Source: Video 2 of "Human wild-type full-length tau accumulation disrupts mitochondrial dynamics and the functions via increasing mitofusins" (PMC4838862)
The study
The authors express full-length, wild-type human tau in HEK293 cells and rat primary hippocampal neurons, and test what it does to mitochondrial dynamics, mitochondrial function and the cells themselves.

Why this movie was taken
It is the tau movie of a pair; the other shows cells given the empty vector. HEK293 cells were transfected with Mito-DsRed2, which labels mitochondria red, and 23 h later with pIRES-EGFP-Tau40, which carries human tau and EGFP (green). The blue is not explained; it looks like a transmitted-light view of the cells. The main text cites this movie for cells stably expressing tau, whereas the supplement describes transient transfection. Live imaging on a Zeiss 510 confocal, one frame every 120 s for 60 min, at 23 h and again at 48 h. The two sessions are joined in one movie, so there is a long gap between them. Single panel; no clock or scale bar is visible in the two frames checked.

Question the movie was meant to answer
In cells given human tau, do the distribution of mitochondria and the shape of the cell and its processes change over time, and if so how?

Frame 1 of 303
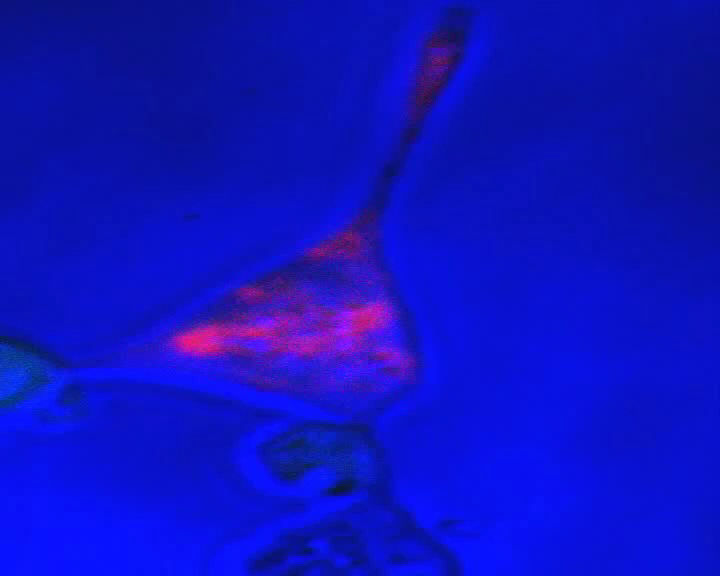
This HEK293 cell keeps its mitochondria spread through the body and into at least one process. Normally, kinesins carry mitochondria outward along microtubules and dynein carries them back, while fusion and fission set their length and connectivity. Tau binds and stabilises microtubules; in other systems, dense tau on microtubules strongly impedes kinesin-1 (PMC7305210) and overexpressed tau hinders transport into neurites (PMC7522022), which could leave mitochondria nearer the nucleus; altered fusion or fission could also cluster them. The experiment asks whether human tau shifts this balance and remodels the cell's processes.

At the start, the cell is spread and anchored, with a broad, tapering body, one arm reaching toward a neighbour and a long, thin process ending in a wider segment. Mito-DsRed2 is strongest as patches at opposite sides of the body, with weaker signal between them, at the base of the long process and in its distal swelling, so mitochondria have reached the periphery. Single organelles are not resolved, so their length and fusion state cannot be judged.

EGFP, presumably translated separately from the tau message, would report expression rather than tau's location. It is clear in the neighbour at the arm's tip and about half as bright in the small cell below. The Mito-DsRed2 cell carries a weak haze through its body, about a third of the neighbour's level, while the large cell at the bottom has almost none. The haze persists where Mito-DsRed2 is weak, so spill-over cannot explain all of it. This cell probably makes a little EGFP, and by inference tau, but autofluorescence remains possible.

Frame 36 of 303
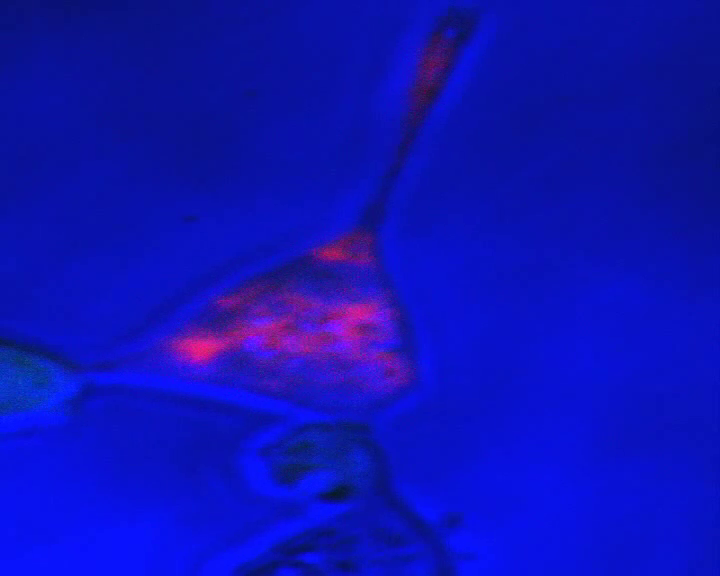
The cell is rearranging its mitochondria locally while keeping their overall spread, so there is no net collapse toward the cell centre yet. Mito-DsRed2 still fills the body, the base of the long process and its distal segment. Within the body, though, the small patch along the upper edge gradually draws out into a streak, the central strands regroup, and the signal at the process base becomes more compact. Short motor-driven runs along microtubules probably cause this, but fusion, fission or movement through the focal plane could look the same.

The cell's outline barely changes, so adhesions and cytoskeleton are holding its shape. The distal swelling becomes slightly narrower and longer, but its mitochondria keep their place along the process, so there is no sign yet of retrograde transport there. The EGFP-positive neighbour edges toward this cell, shortening the thin bridge between them. The weak EGFP-channel haze in the Mito-DsRed2 cell is unchanged, so nothing ties this remodelling to a change in expression.

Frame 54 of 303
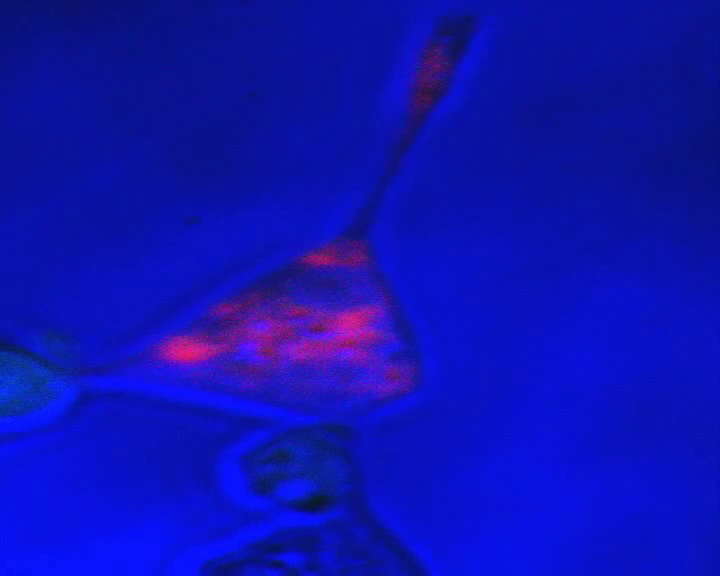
The cell keeps its mitochondria spread, but those in the long process may be starting to leave its end. Mito-DsRed2 in the distal swelling now stops a little further short of the tip and looks weaker. Minus-end-directed transport by dynein could do this, but so could bleaching or a focus change, and the signal has not built up in the body to match. The patch near the arm edges toward the neighbour, the opposite direction, so there is still no common inward flow.

The upper corner of the body, where the process begins, shifts slightly toward the neighbour and carries its mitochondria along, which suggests modest cytoskeletal pulling rather than transport alone. The EGFP-positive neighbour pushes out a small lobe beside the arm, which then flattens, probably an actin ruffle or a bleb. The cells below slide sideways together while debris on the dish stays put, so they are really moving. The Mito-DsRed2 cell has only its weak EGFP-channel haze, so tau's role remains unproven.

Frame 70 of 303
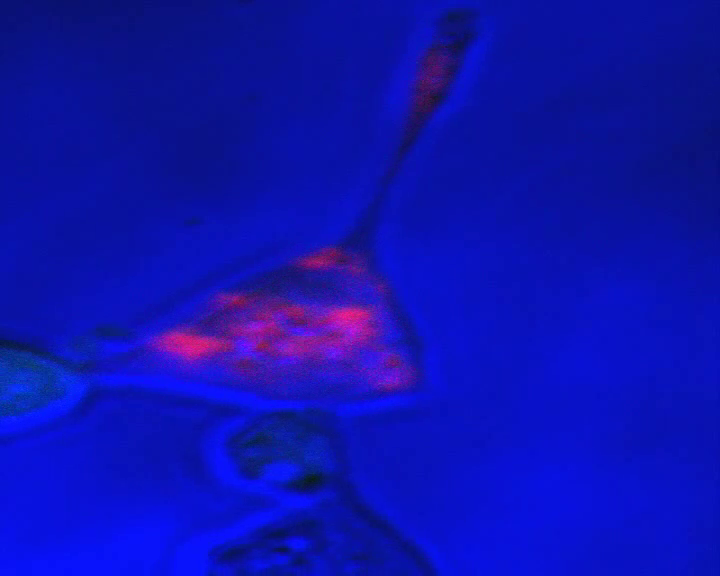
The cell is redistributing mitochondria within the long process and within the body, still without gathering them at the centre. In the distal swelling, Mito-DsRed2 draws slightly further from the tip while its body-side end stays where it was. This modestly supports the inward shift suggested earlier, probably by dynein-driven transport, although cytoplasm squeezed along the process could carry mitochondria the same way. The patch near the arm changes from rounded to a wedge trailing toward the body, while the patch on the opposite side and the one along the upper edge become more compact, which fits local regrouping.

The cell's lower edge draws upward slightly and the small cell beneath moves with it, suggesting gentle contraction or pulling between neighbours. The EGFP-positive neighbour's lobe re-forms, flattens and extends again along the arm, so it is recurrent protrusive activity, either ruffling or blebbing, rather than a single event. The EGFP-channel haze in the Mito-DsRed2 cell stays weak and steady, so tau cannot yet be held responsible.

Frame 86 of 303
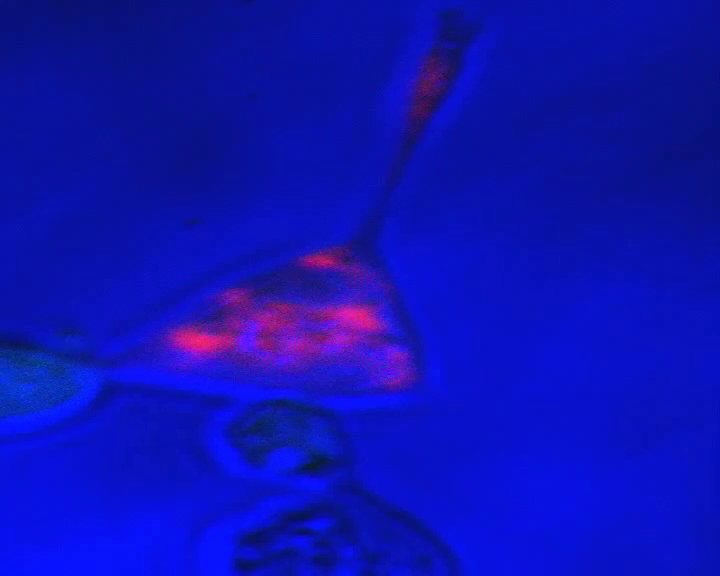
The cell is drawing in its side toward the neighbour, and the mitochondria there now move inward. The Mito-DsRed2 patch near the arm shifts modestly toward the middle of the body and its trailing edge leaves the arm's base, reversing its earlier outward drift. The EGFP-positive neighbour advances over the same period, most clearly near the end, and shortens the arm while its lobe flattens away. Cortical contraction or pushing by the neighbour could therefore carry the mitochondria inward, as could dynein. The patch on the opposite side holds its place, so this is still not perinuclear gathering.

In the long process, the Mito-DsRed2 signal keeps withdrawing from the tip and brightens on its body side. This is the third interval in a row with a shift in that direction while the tip and the dish debris hold, so a slow, sustained inward drift now fits better than back-and-forth movement. Dynein could drive it, and so could cytoplasm squeezed along the process. The cells below keep sliding sideways, and the small one presses up beneath this body as its lower edge rises slightly.

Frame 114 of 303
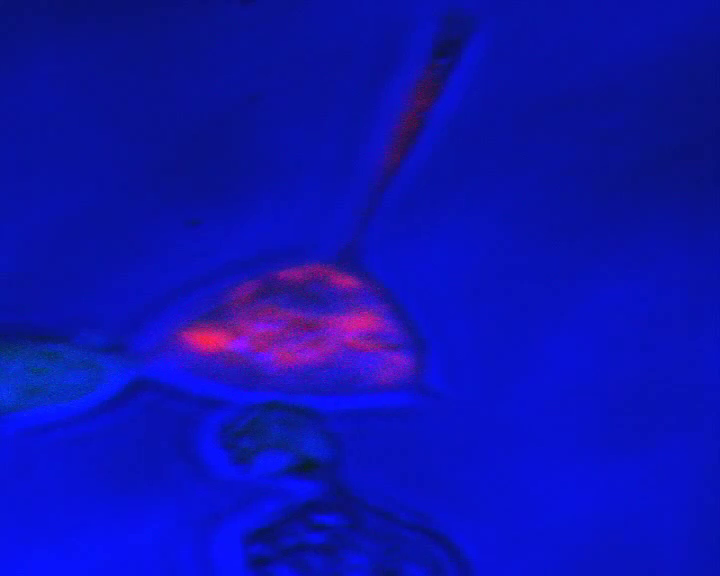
The cell is beginning to round up, the first clear change in its shape. Its straight upper edge bows into a dome and the corner bearing the long process sinks toward the body, mostly late in the interval. A fine point remains at the opposite lower corner, probably a retraction fibre still attached to the dish. Actomyosin contraction or weakening adhesion could cause this; mitotic entry or light stress remain possible.

The mitochondria follow the new outline: the Mito-DsRed2 patch along the upper edge spreads into an arc under the dome, and the patch near the arm moves slightly inward as the EGFP-positive neighbour advances. In the long process, the swelling narrows and its mitochondrial signal stretches well down the neck while the tip stays put. Its midpoint moves about an eighth of the process length toward the body, the largest shift so far, and it continues the inward drift. Cytoplasm drawn along the narrowing process could carry the mitochondria as well as dynein could. They still form no single central cluster.

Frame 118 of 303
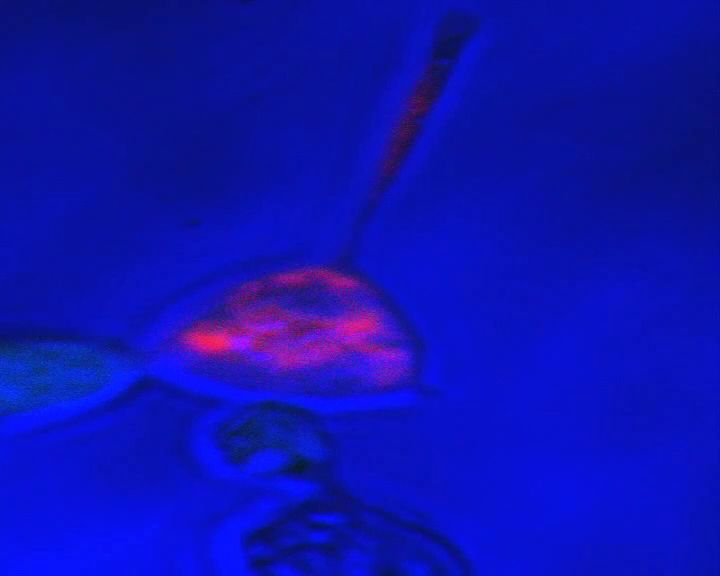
The cell continues its slow rounding with only a small step, since the movie adds just one new image here, and its mitochondria rearrange with it rather than gathering at the centre. The top of the dome and the root of the long process settle slightly toward the body while the distal tip stays put, so the thin neck is drawn out a little. This fits mild cortical contraction against an anchored tip, and the fine point at the opposite lower corner also still holds.

The Mito-DsRed2 arc under the dome looks a little flatter and more continuous, and the patch near the arm shifts barely inward as the EGFP-positive neighbour edges closer. Mitochondria being carried by the moving cytoplasm explains this as well as motor transport does. In the long process, their signal again leaves the tip side and reaches slightly further down the neck, so the inward drift continues through this step, while the neck stretches with it.

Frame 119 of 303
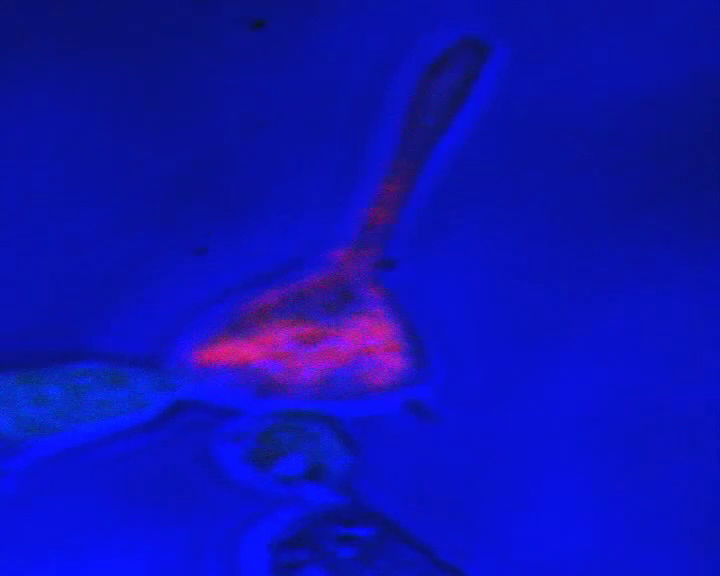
The cell has reversed its rounding and refilled its long process, but across an unrecorded gap. The debris jumps along with the whole field, so this is not one imaging step. The neighbours keep their arrangement, which makes a full 25 h gap hard to credit, though I cannot exclude the 48 h session.

Relative to the debris, the process tip barely moves, while its thin neck becomes a thick, continuous arm and the dome flattens into a slope. Cytoplasm has probably flowed back into the process as cortical tension eased. Mitotic rounding, which I had left open, now looks unlikely. The weak EGFP-channel haze, at background level in the thin process before, now fills it evenly, as a soluble protein carried in with cytoplasm would.

Mito-DsRed2 has nearly left the distal process, apart from a faint, even glow, and now sits in its neck and root. In the body, it merges into a broader band beside a dim oval, possibly the nucleus. This strengthens the case for inward redistribution, although cytoplasmic flow or refocusing could contribute. The haze rises in the process just as Mito-DsRed2 falls there, so it is not spill-over from labelled mitochondria and is probably EGFP. This cell is then probably making some tau, but tau remains unproven as the cause. The brighter EGFP-positive neighbour has advanced.

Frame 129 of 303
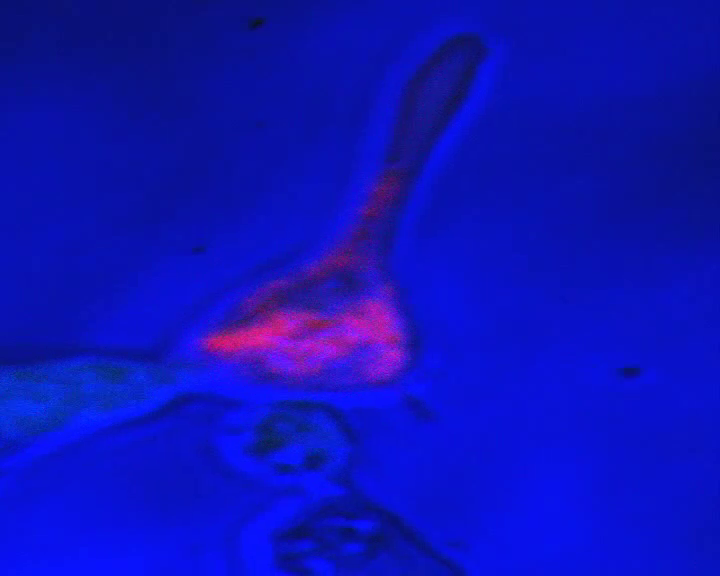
The cell is broadening the root of its long process, so the body now flows smoothly into it where there had been a pinched junction. The distal segment also widens slightly while its tip stays nearly in place. Cytoplasm entering an anchored process, with the cortex relaxing there, would explain both, and supports the refilling I suggested earlier.

The mitochondria take no further step inward along the process: Mito-DsRed2 in the neck stays patchy and its far edge holds its place, while the signal in the widened root grows. Mitochondria brought in with body cytoplasm, or carried by kinesin, could add to the root, and the halt argues against steady clearance toward the body, although the distal end remains nearly empty. Around the dim oval, the broad mitochondrial band and the thin one along the upper edge persist, so the probable nucleus is bordered without tightening into a cluster.

On the neighbour's side, the point of the band draws slightly inward as the EGFP-positive neighbour edges closer. The body's lower edge and the small cell beneath rise together, consistent with continued mechanical coupling.

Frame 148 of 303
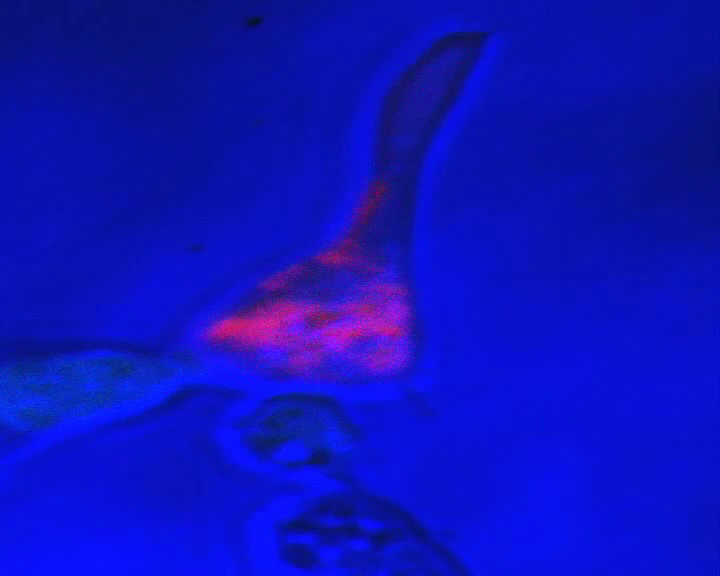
The cell keeps filling and spreading its long process, but its mitochondria do not follow. The neck and distal segment widen, while Mito-DsRed2 in the neck thins to a strand along one side, leaving the newly broadened part almost without signal. Mitochondria held on a microtubule bundle, or poorly supplied by kinesin, would explain this better than free drift with cytoplasm; loss of focus remains possible. The strand's far edge ends nearer the body by the end, so its pause gives way to a retreat late in the interval.

The rounded process tip sharpens into a corner about midway through the interval and keeps it, probably through local actin-driven extension or tension on a small adhesion.

In the body, the dim gap around the probable nucleus becomes wider and clearer, with a thin mitochondrial strand on one side and the broad band on the other. The distribution is now biased toward the body without forming a tight perinuclear cluster. The even EGFP-channel haze stays in the process that mitochondria are leaving, so cytoplasm reaches where they do not; tau remains unproven as the cause.

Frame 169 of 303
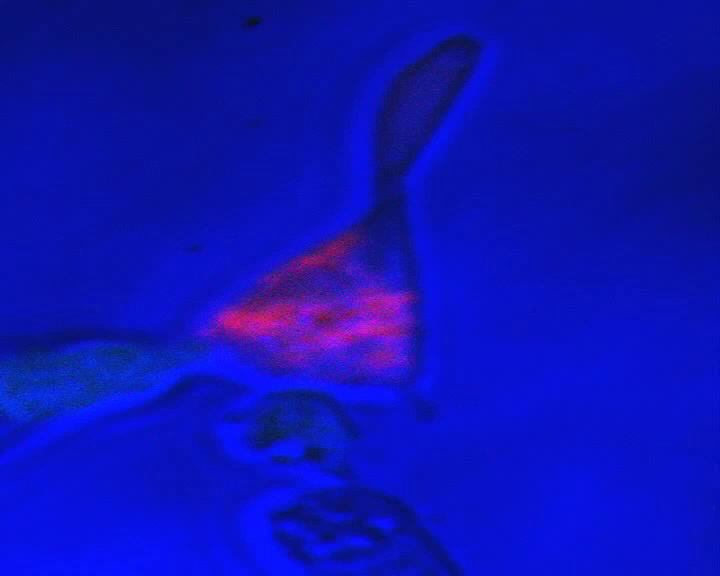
The cell is pinching its long process where it meets the body and withdrawing mitochondria from that junction, so the refilling I described has reversed. The neck narrows gradually and becomes a distinct constriction by the end, while the distal segment stays swollen and nearly in place. Its sharp tip rounds off and draws back slightly, so the extension or tension that made it did not last. Local cortical contraction around an anchored process could do this, as could membrane tension beading a thinly supported tube.

The Mito-DsRed2 strand retreats steadily from the neck to the body's sloping edge over the first five or so images, about 10 min at the stated interval, starting before the constriction is obvious. Squeezing at the pinch alone is therefore an incomplete explanation; dynein-driven transport or an early inward cytoplasmic flow is plausible. With only a faint, even glow left in the process, the bias toward the body is stronger, though mitochondria still span the body without a tight perinuclear cluster. The EGFP-channel haze does not leave with them, which argues against bulk emptying of the process. Tau is still unproven as the cause.

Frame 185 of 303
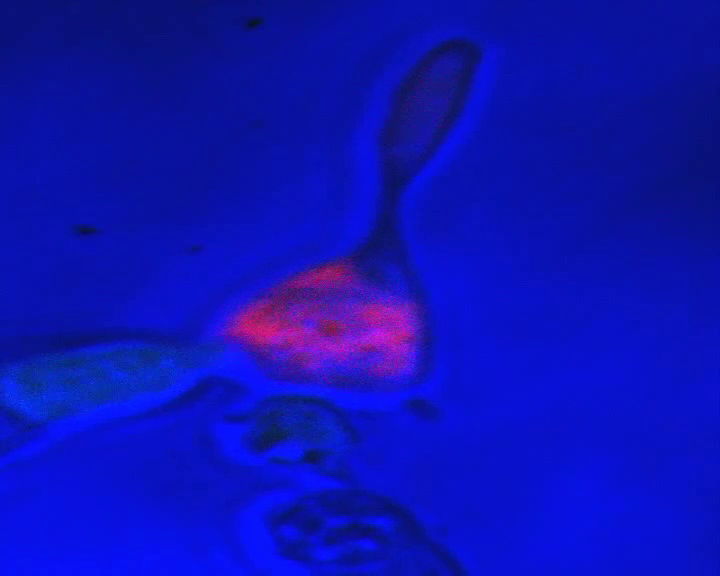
The cell is rounding up again, drawing its shoulder down from the anchored process and stretching the pinched junction into a longer, thinner neck. The distal swelling slims slightly while its tip holds. The body's slopes bow outward, and its lower corner rounds away from a small dark point, probably a residual adhesion or retraction fibre. Since similar rounding reversed before, repeated actomyosin contraction against a lasting tip adhesion fits best, though weakening adhesion or early mitotic rounding is possible.

The mitochondria become more compact with the body. The Mito-DsRed2 strip along the upper slope descends with the shoulder and shortens, the point facing the advancing EGFP-positive neighbour moves inward, and the strands blur into a fuller mass. The dim gap around the probable nucleus narrows. The labelled area shrinks by about a tenth while total Mito-DsRed2 signal stays the same, so crowding as the outline closes in explains this as well as dynein transport does, and a thickening cell would add out-of-focus blur. The process keeps only its faint, even glow.

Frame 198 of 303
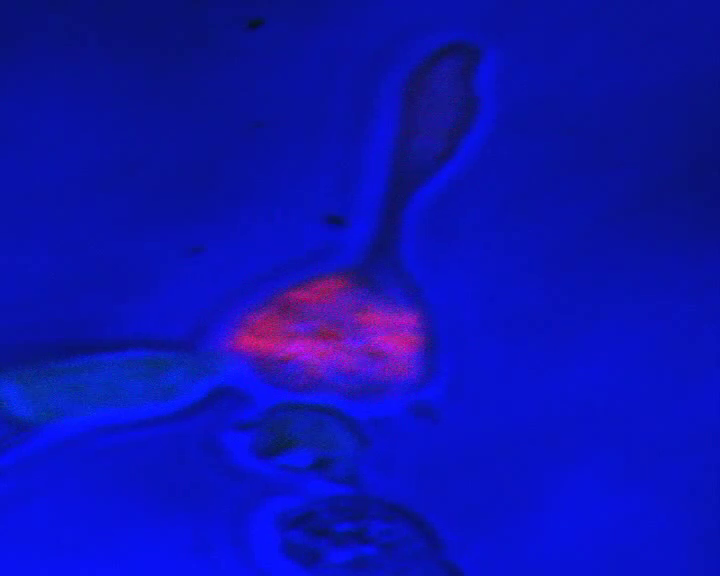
The cell is easing the pinch in its long process while its body continues to pull away from the anchored tip. The distal swelling slims gradually as the neck beside it thickens, so the bulge becomes a smoother tube with its narrowest part closer to the body. Cytoplasm draining from the swelling into the neck would explain this, driven by cortical contraction or by membrane tension as the process is stretched. A small notch also forms near the tip.

The body's shoulder settles further and its lower corner rounds away from the residual attachment, while the lower edge and the small cell beneath shift together, again suggesting coupling.

Mitochondria still do not enter the thickened neck. The Mito-DsRed2 patches move with the body, and the mass separates again into clearer streaks with dim gaps. The fuller mass I described earlier was therefore not lasting clustering; regrouping or a focus change could explain both.

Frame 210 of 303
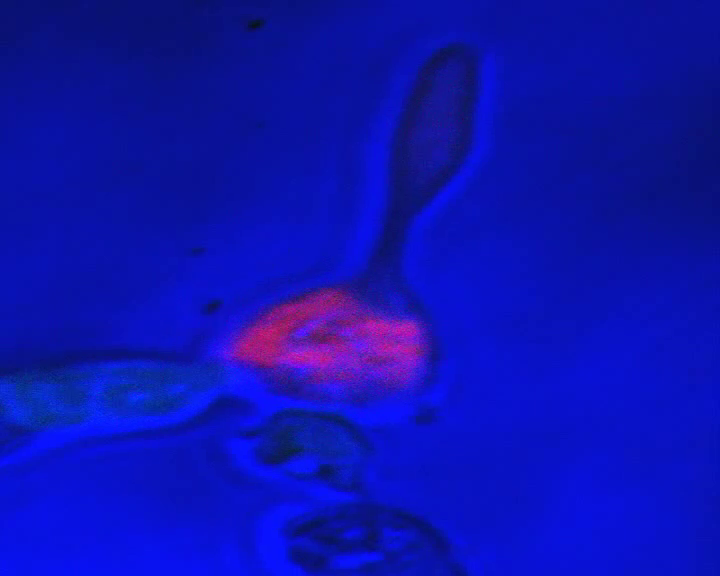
The cell closes its mitochondrial patches into a fuller ring around the dim centre, probably the nucleus, rather than packing them against one side of it. The separate Mito-DsRed2 streaks along the upper slope merge gradually into one continuous band that curves round toward the neighbour's side and joins the lower mass. Because signal remains over the centre and still reaches the body's edges, this is only a looser perinuclear bias. Regrouping along microtubules, crowding as the body shortens, or a focus shift could each produce it.

The body, the EGFP-positive neighbour and the cells below all move slightly away from the process tip, while the tip and stuck debris stay put, so a mechanically coupled group is pulling against a firm adhesion. Under this tension the distal swelling slims into a spindle and its notch smooths out. The dark point at the body's lower corner also persists. Mitochondria still do not re-enter the process, although the EGFP-channel haze fills it, so cytoplasm and mitochondria remain unequally shared.

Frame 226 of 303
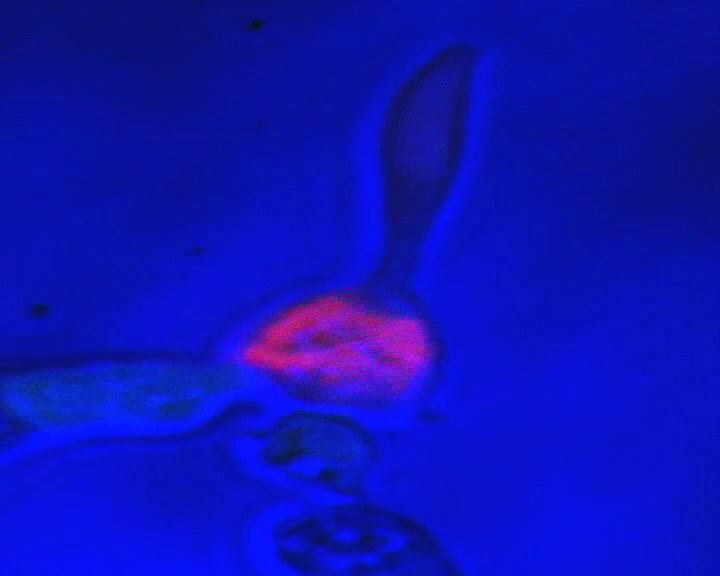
The cell shifts cytoplasm down its long process toward the body, while its mitochondria still stay out. The distal end narrows to a pointed corner that holds its place, the bulge moves down the shaft, and the neck thickens gradually into a broad tube that pinches only where it meets the rounded body. Cortical contraction near the anchored tip, or tension along a membrane tube, could squeeze the contents this way. The process is being reshaped more than withdrawn.

In the body, Mito-DsRed2 sharpens into a narrower curved band on the neighbour's side, and its point moves inward late in the interval as the EGFP-positive neighbour advances. The opposite side moves less. This one-sided shift fits pushing by the neighbour, or contraction where the two cells meet, at least as well as dynein-driven gathering. The ring around the dim centre persists, with strands and gaps crossing it and no further perinuclear packing.

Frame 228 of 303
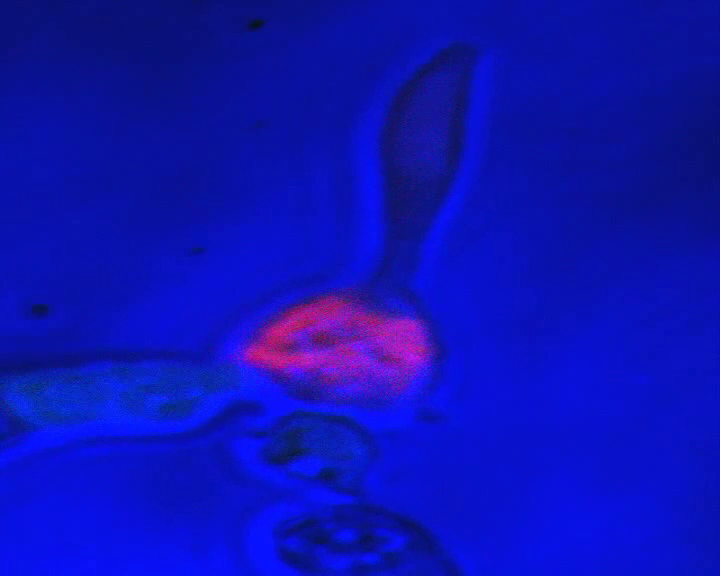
The cell cannot be said to have moved or stopped here, because the movie holds one picture through this interval and adds no new image of it. A new picture appears only about every third movie frame. The anchored process with its narrowed root and pointed tip, the Mito-DsRed2 band, opposite patch and central strands, the EGFP-positive neighbour and the cells below are therefore the same observation as before.

This interval is no test of whether transport or contraction has paused, nor of how long the mitochondria-poor process lasts. It leaves dynein-driven gathering, pushing by the neighbour and local contraction where they stood.

